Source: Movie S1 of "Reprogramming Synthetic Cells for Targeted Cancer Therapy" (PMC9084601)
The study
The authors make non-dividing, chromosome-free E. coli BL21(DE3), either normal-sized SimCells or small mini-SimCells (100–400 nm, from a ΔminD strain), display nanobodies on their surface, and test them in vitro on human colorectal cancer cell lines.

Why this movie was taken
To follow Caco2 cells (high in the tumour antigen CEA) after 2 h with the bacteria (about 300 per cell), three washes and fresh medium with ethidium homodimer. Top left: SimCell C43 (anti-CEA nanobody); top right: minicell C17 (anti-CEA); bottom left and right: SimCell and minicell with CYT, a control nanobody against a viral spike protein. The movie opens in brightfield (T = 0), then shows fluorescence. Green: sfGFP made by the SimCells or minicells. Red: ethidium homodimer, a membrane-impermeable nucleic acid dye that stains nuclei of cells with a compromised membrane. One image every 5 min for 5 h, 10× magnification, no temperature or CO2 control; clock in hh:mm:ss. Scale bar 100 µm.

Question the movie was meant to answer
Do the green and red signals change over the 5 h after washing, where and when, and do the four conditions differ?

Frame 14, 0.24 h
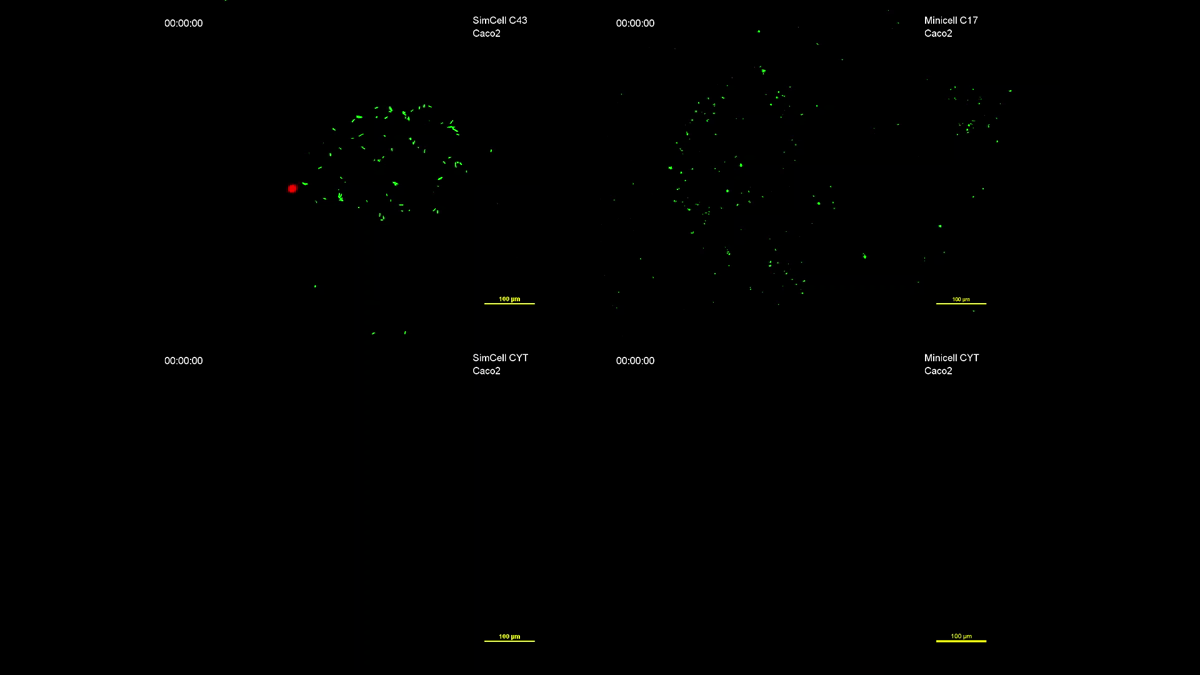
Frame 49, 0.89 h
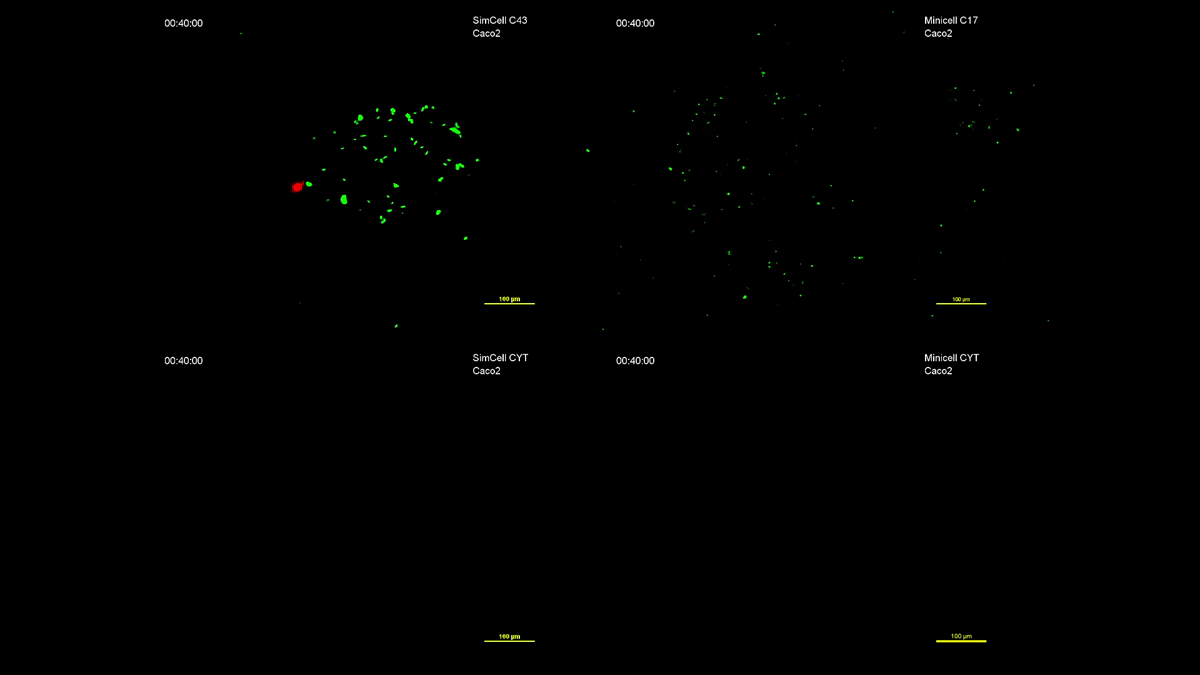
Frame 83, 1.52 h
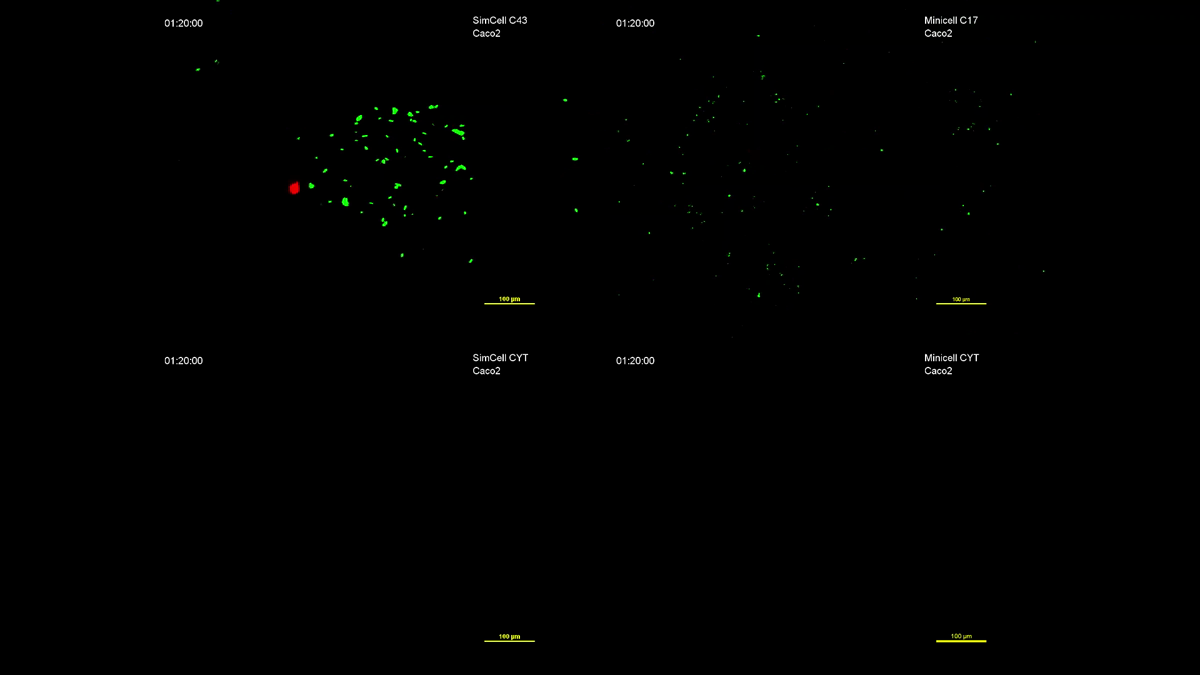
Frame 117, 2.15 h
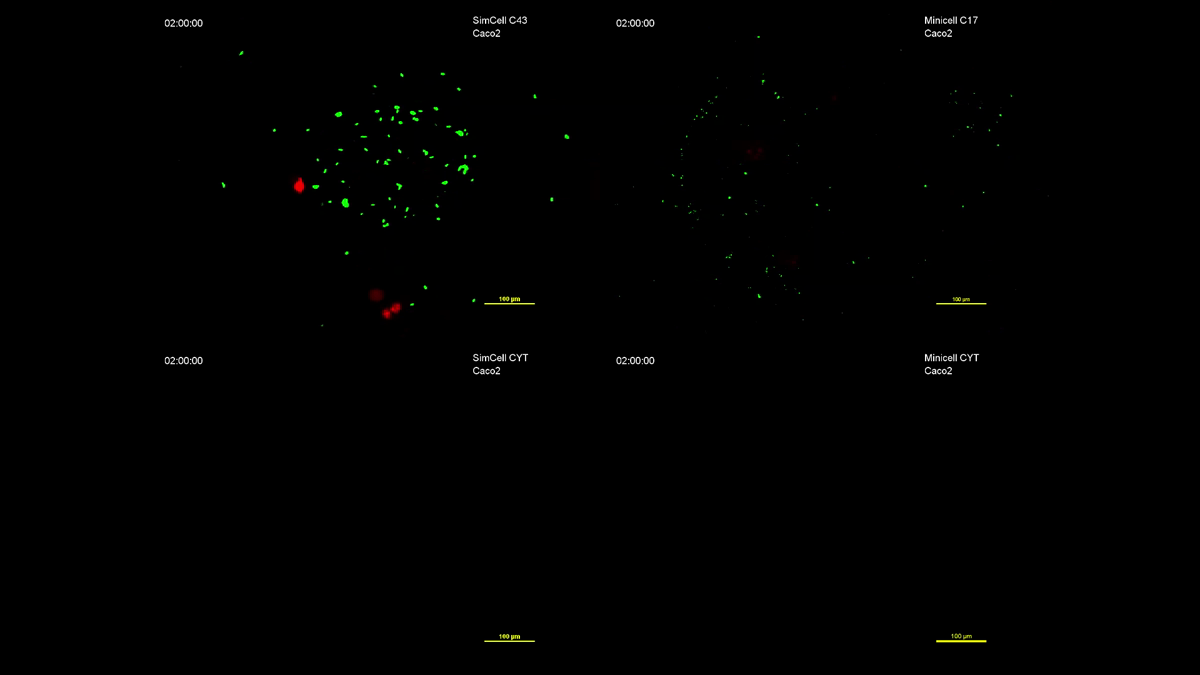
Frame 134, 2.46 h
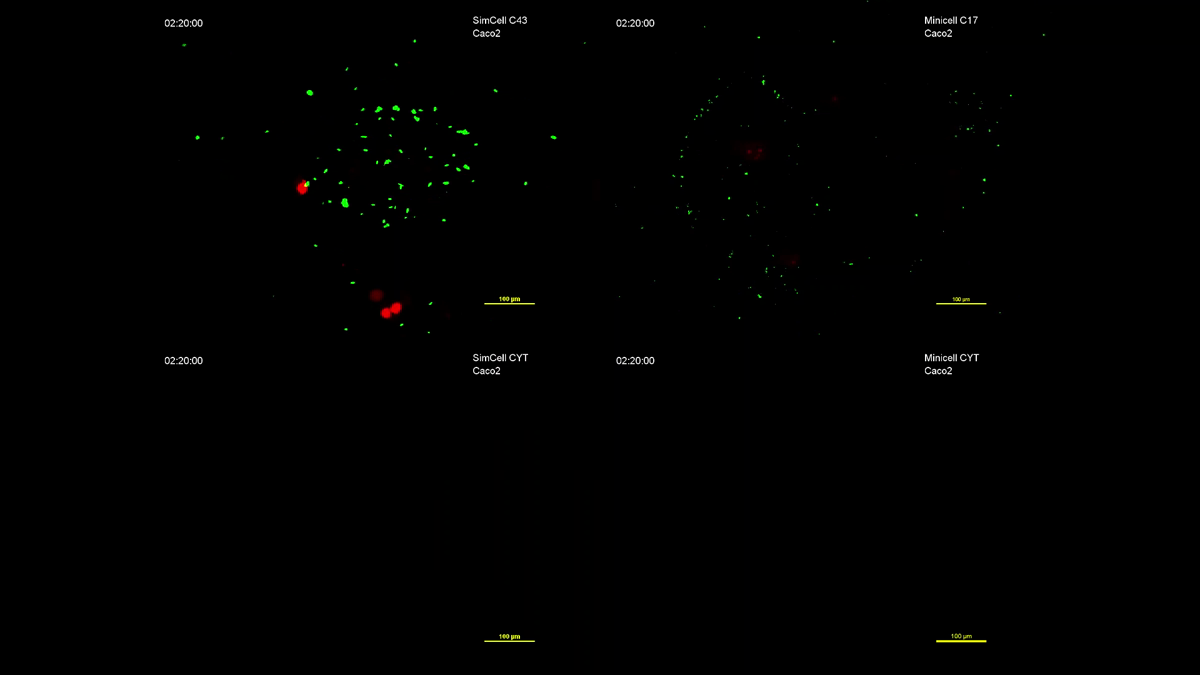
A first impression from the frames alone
Bound SimCells enlarge first, then clumps open into rods and the free population grows. Seen: until about 1:20 most sfGFP bodies on the island enlarge at roughly constant number. After about 1:40 clumps at the margin break into small rods, and bodies off the island rise from about 5 toward 40. Established: a cell without a chromosome cannot divide. Inference: the order (enlargement, then separation and release) is what slow growth of a subpopulation that kept its chromosome would give, with daughters inheriting too few CEA bonds to stay. Competing explanations are continued sfGFP synthesis and swelling, local clumping, defocus, and simple release plus inflow. C17 minicells show no matching gain, which weakly favours something specific to SimCells over a shared optical effect.

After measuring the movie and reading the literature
Bound bacteria brighten, then leave; no multiplication seen
In one filmed field, chromosome-free bacteria on a tumour-cell island became about twice as bright on screen in the first 75 to 90 minutes and were then found increasingly off the island, while total number and total green stayed nearly constant, which fits release of existing cells better than growth and division.

The first reader saw bound SimCells enlarge, clumps open into rods and a free population grow, and inferred division of cells that had kept a chromosome. The tests that would decide this (DNA stain, colonies from this sample, focal stack, raw data) cannot be run here. What can be measured, in one field, does not support growth as the main cause.

Enlargement. Lone rods that could be followed double in displayed green by 90 min (x2.03, IQR 1.83-2.25, n=26). They lengthen by about 15% and widen by about 18%, so aspect ratio falls from 1.74 to 1.57; cells preparing to divide should mainly lengthen. Scaling the first frame about two-fold with slight blur, under the same clipping, gives area and sum near those at 75 min; blur alone does not. C17 minicells do not brighten. More sfGFP per cell is the simplest reading, and chromosome-free cells do express plasmid genes (PMC7104398), but lamp or focus effects peculiar to this well remain possible.

Opening of clumps. At 60 min both the C43 and C17 wells lose about half their detectable bodies, then recover. Blobs at 60 min show rods again at 80 min. Much of the first opening is therefore refocusing. Later separation is real in at least one horseshoe chain, between about 105 and 145 min.

Free population. Off-island peaks rise from 9 to 49 while island peaks fall from 58 to 31. From 75 min, total green is flat (0.1% per h, CI -1.4 to 1.6) and peaks nearly so (1.2% per h, CI -0.7 to 3.2). The same measurement would see daughters added to a quarter of the bodies (74 to 90 peaks; green +28%). Against this reading: peaks rise by 13 overall, 67 to 80, and connected bodies rise 2.9% per h with a CI above zero. Separating clumps or inflow would do this, but so would a little division. Clipping and exchange across the edges mean that only net change is measured. Parents survived in earlier I-CeuI cultures, although this paper's induced culture gave no colonies over 72 h.

The paper already states that SimCells unbind from dead cancer cells and dissipate by 5 h, and its stills show this unmeasured. In the one C43 island, off-island bodies rise from about 65 min, before ethidium is clear inside it at about 180 min; settling or inflow could explain that. The result is ordinary: brightening, then release.

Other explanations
1. Slow division of a chromosome-retaining subpopulation with daughters released, as the main cause: about 8%. FOR: unpurified I-CeuI cultures of an older system kept 1.4-8.7% parents (PMC7104398); the +13 peaks and the rise in connected bodies. AGAINST: flat green after 75 min, lone rods brighten as a whole group (lower quartile x1.83) and not as a subset, aspect ratio falls; this paper's induced culture gave no colonies in 72 h and flat OD. A few per cent of dividing cells cannot be excluded.
2. Defocus alone. FOR: shared trough and recovery. AGAINST: blur at fixed gain leaves the sum at 92k and removes saturated pixels, while both rose; gain persists when rods are resolved. Limit: if frame 0 was already far above the ceiling, blur could add displayed green; the 7 rods below 180 at the start argue against this only weakly.
3. Lamp or gain change. AGAINST: C17 fell over the same time; panel-specific settings not excluded.
4. Local clumping: cannot explain lone-rod brightening.
5. Inflow and settling: probable contributor. Off-island steps about 11 um per 5 min and hundreds of unmatched bodies (old mask); explains the excess off-island peaks without division.

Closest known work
Nearest: PMC9084601 (opened), the source: same movie, reports unbinding and dissipation. Left as new: only the measured order and the near-constant totals in one field. PMC7104398 (opened): I-CeuI SimCells keep making plasmid-coded protein after chromosome loss, and unpurified cultures keep 1.4-8.7% parents; older plasmid, no tumour cells. PMC13012131 (opened at passages): BL21 SimCells with nanobodies, escape below 1e-8; bacterial targets. PMC4604555 (opened at passages): living E. coli on PET, early reversible loss, then division into clusters; different surface and cells. PMC11263347, PMC5491521: search abstracts only.

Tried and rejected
First label mask rejected because it deleted saturated clumps; its counts are not used. Clump areas in a check not used (mask, drift). Detrended C43 and C17 sums correlate weakly over the whole movie (r=0.13, p=0.31; peaks r=0.30; a check, old mask), so only the 60 min trough is claimed as shared. Blurring the 80 min clumps improved the match to 60 min for two of four windows clearly, one slightly, and not for the fourth, which the mask had erased. Linking of free bodies is ambiguous, so no departure or division of a single cell is claimed. Blur-only rejected as the cause of brightening.

